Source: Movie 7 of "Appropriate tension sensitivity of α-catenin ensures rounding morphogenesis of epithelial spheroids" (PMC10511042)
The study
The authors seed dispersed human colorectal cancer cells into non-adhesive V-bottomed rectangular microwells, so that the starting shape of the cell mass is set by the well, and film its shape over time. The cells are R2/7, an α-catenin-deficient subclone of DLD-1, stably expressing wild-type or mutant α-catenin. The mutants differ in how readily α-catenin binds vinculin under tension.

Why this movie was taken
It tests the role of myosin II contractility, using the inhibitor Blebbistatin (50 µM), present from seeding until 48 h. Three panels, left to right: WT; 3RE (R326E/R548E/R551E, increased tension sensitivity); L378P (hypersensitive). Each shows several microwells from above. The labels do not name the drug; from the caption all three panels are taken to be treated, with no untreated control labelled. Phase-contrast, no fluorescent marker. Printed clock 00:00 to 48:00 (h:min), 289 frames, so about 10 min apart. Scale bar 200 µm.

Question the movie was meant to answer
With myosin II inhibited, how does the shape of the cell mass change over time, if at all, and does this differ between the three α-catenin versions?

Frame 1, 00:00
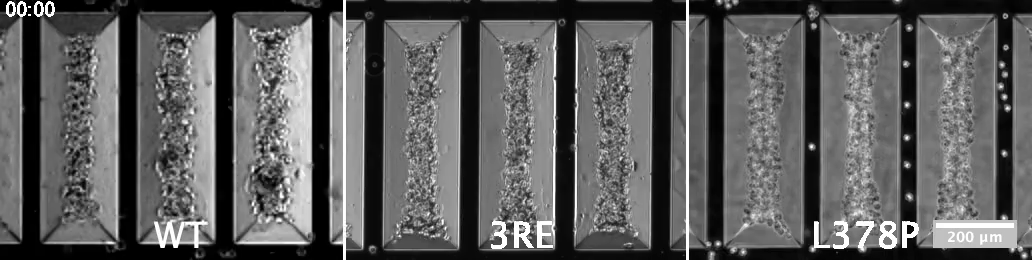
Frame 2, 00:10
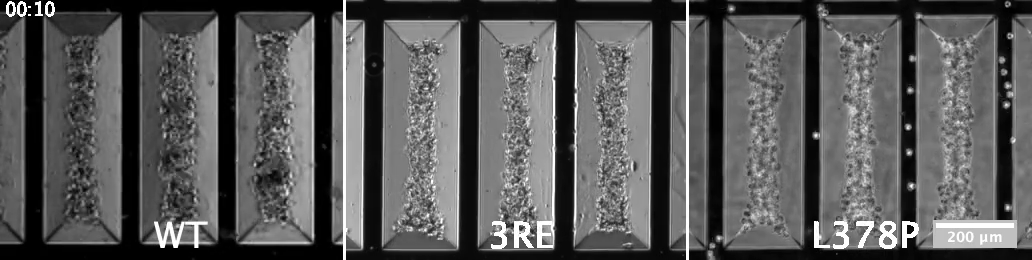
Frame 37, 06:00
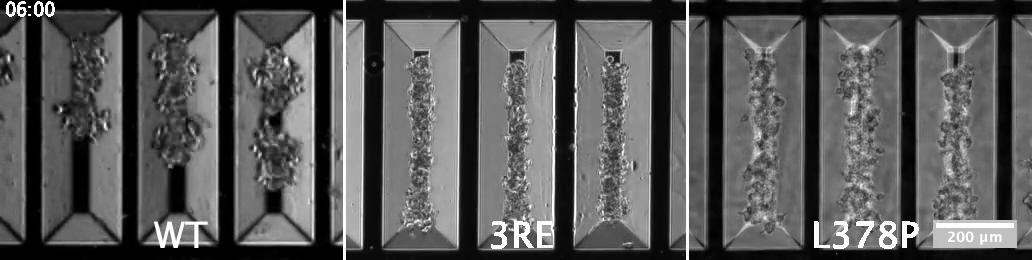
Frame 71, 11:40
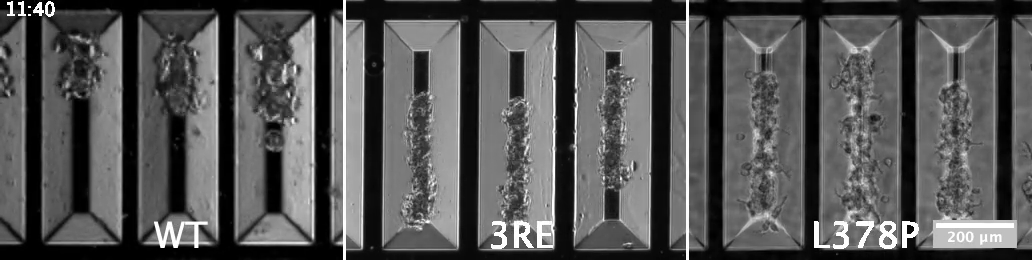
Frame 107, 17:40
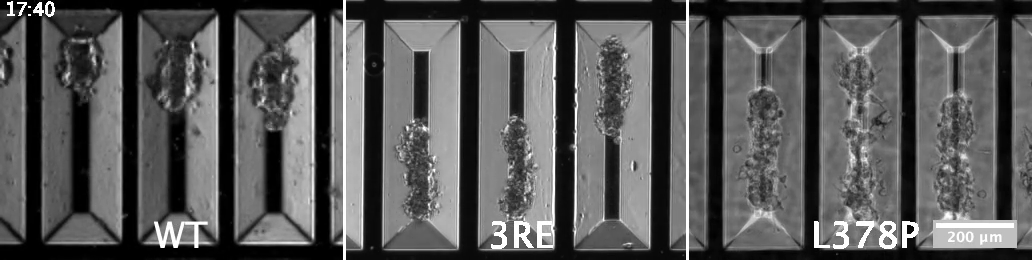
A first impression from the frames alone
A mutant that stays a strip without the drug gathers when myosin II is inhibited. Seen: the L378P strips shorten to roughly half their starting length by 48:00, and the lobed middle strip folds into a block by about 41:00. My notes on the paper's companion movie without a named drug record L378P as a long lobed strip at 48 h. Established: tension on α-catenin exposes its vinculin site and strengthens junctions. Inference: with hypersensitive α-catenin, contractility may jam the tissue into stiff local clusters, so lowering tension makes it fluid enough to merge. Myosin would then oppose tissue-scale rounding in one genotype while speeding it in another.

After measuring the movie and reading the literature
Mutant strips gather; myosin's role not shown
Three of three filmed cell strips with a hypersensitive junction protein shortened to a bit over half their length with myosin blocked, and three of three drug-free strips did not, but the paper's outline measurements on 42 treated and 38 untreated masses nearly overlap, so a special braking role for myosin in this mutant is not shown.

The key tests cannot be run here: strip length in vehicle-matched L378P wells, cell counts, and neighbour exchange under Blebbistatin. What follows is what three treated and three drug-free wells, and the published plots, allow.

The strips do gather. In the Blebbistatin movie, 3 of 3 L378P masses shorten from 459-520 µm to 255-280 µm by 41 h, and the middle one bends into a C and closes into a block by 41 h. In the drug-free movie 0 of 3 shorten comparably: they keep 92-96% of their length while spreading sideways and growing in projected area. The measure also recovers the obvious rounding of WT, and drift or repeated frames do not explain the result. The contrast is real for these six wells.

It does not establish a myosin brake peculiar to this mutant. The authors traced 42 treated and 38 untreated L378P masses, and circularity follows nearly the same course, ending near 0.54 and 0.50. That small rise is significant, but WT and 3RE rise too. L378P also shortens in 3 of 3 wells under the dynamin inhibitor, where circularity does not differ from untreated. And treated L378P stays slow: it needs 16-28 h to lose a quarter of its length, against 6-8 h for treated WT, so most of the mutant delay persists under the drug.

Several measurements go the other way. The length contrast is complete in the wells shown. My own circularity also separates the two sets. Circularity mixes elongation with roughness, so overlapping curves cannot exclude a length effect. Treated masses hardly re-lengthen (0-15 µm, against 20-53 drug-free), and the paper says bent drug-free L378P masses reopen. The one drug-free mass in Fig. 7F that looks shorter at 17:30 is cut by the frame and was in different wells with fewer cells. That the three drug-free wells are atypical is therefore inference.

Growth may add to the visual difference: drug-free masses expand in 3 of 3 wells and treated ones do not, and blebbistatin is established to block cytokinesis. Vehicle and batch are not reported as matched.

The source paper is the nearest, and only, paper opened. It shows the treated mutant gathering and plots its circularity; only strip length is added here. Measuring length and fold lifetime in the existing wells would settle the remaining reading, that contractility reopens folds, which I put at 8%.

Overall: observation confirmed; cause untested; genotype-specific brake not supported.

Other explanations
1. The drug limits growth (about 40% as a contributor; not exclusive). For: drug-free L378P area grows about 1.4-1.6-fold in 3 of 3 wells at near-constant length; treated area falls, then ends near or below its start. It is established that blebbistatin blocks cytokinesis. Against: projected area is not cell number; lack of growth alone does not shorten a strip.
2. Well, batch or vehicle differences (about 30% as a contributor). For: the control is labelled 'Untreated', not DMSO; recordings are separate and look different; cells were seeded per ring, not counted per well. Against: nothing measured; untested.
3. A contractility brake, or jamming, specific to L378P (about 8%). For: 3 of 3 versus 0 of 3 shortening; treated masses hardly re-lengthen before 41 h (0, 0, 15 µm, against 20, 46, 53 drug-free and 71, 86, 107 with Dynasore). Against: Fig. S4 overlap, and a small rise shared by all three genotypes; Dynasore gathering; treated L378P still takes 16-28 h to lose a quarter of its length against 6-8 h for treated WT. The required test, neighbour exchange rising with the drug, was not possible; the paper's tracking without Blebbistatin found little local exchange in WT, L378P or L344P.
4. Toxicity or passive collapse (about 5%). For: treated masses darken late. Against: they keep protruding and changing, and actin-inhibited WT masses keep their length in Movie 8.

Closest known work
PMC10511042, the source, is the only paper opened: the same experiment with untreated comparison; it concludes that myosin II is not involved in the mutant abnormality and measures circularity. Left as new: only the strip-length measurement and its 3-versus-3 well contrast. Seen as search openings only, not read: PMC10403547 (general Rho-kinase inhibition delays 3D segregation of zebrafish cell types, another system, no α-catenin mutant); PMC7387529 (spheroid fusion beyond the liquid-drop model); PMC5087688 (α-catenin mechanotransduction in zebrafish convergent extension). In seven searches no title or opening reported Blebbistatin restoring gathering in an α-catenin vinculin-hypersensitive mutant; this is a limited search.

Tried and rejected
Drift and duplicated frames: no effect found. A first segmentation with one Otsu cut gave loose outlines and included stray cells in grooves; a tighter cut and a row-width length replaced it. Both segmentations give the same L378P contrast. Machine circularity separates Movie 7 L378P (0.58-0.76 at 46 h) from Movie 5 (0.37-0.39), which goes against my reading; the published 42-versus-38 freehand values do not show so large a gap, and I gave those more weight. In Movie 9 one outline merged neighbouring wells early, so its lengths are noisier. Re-elongation is unreliable for WT and 3RE, where trails of stray cells join the mass (m5_3RE well 2: 241 µm). Movies 4, 6 and 8 were viewed as contexts. Neighbour exchange cannot be measured at this resolution.

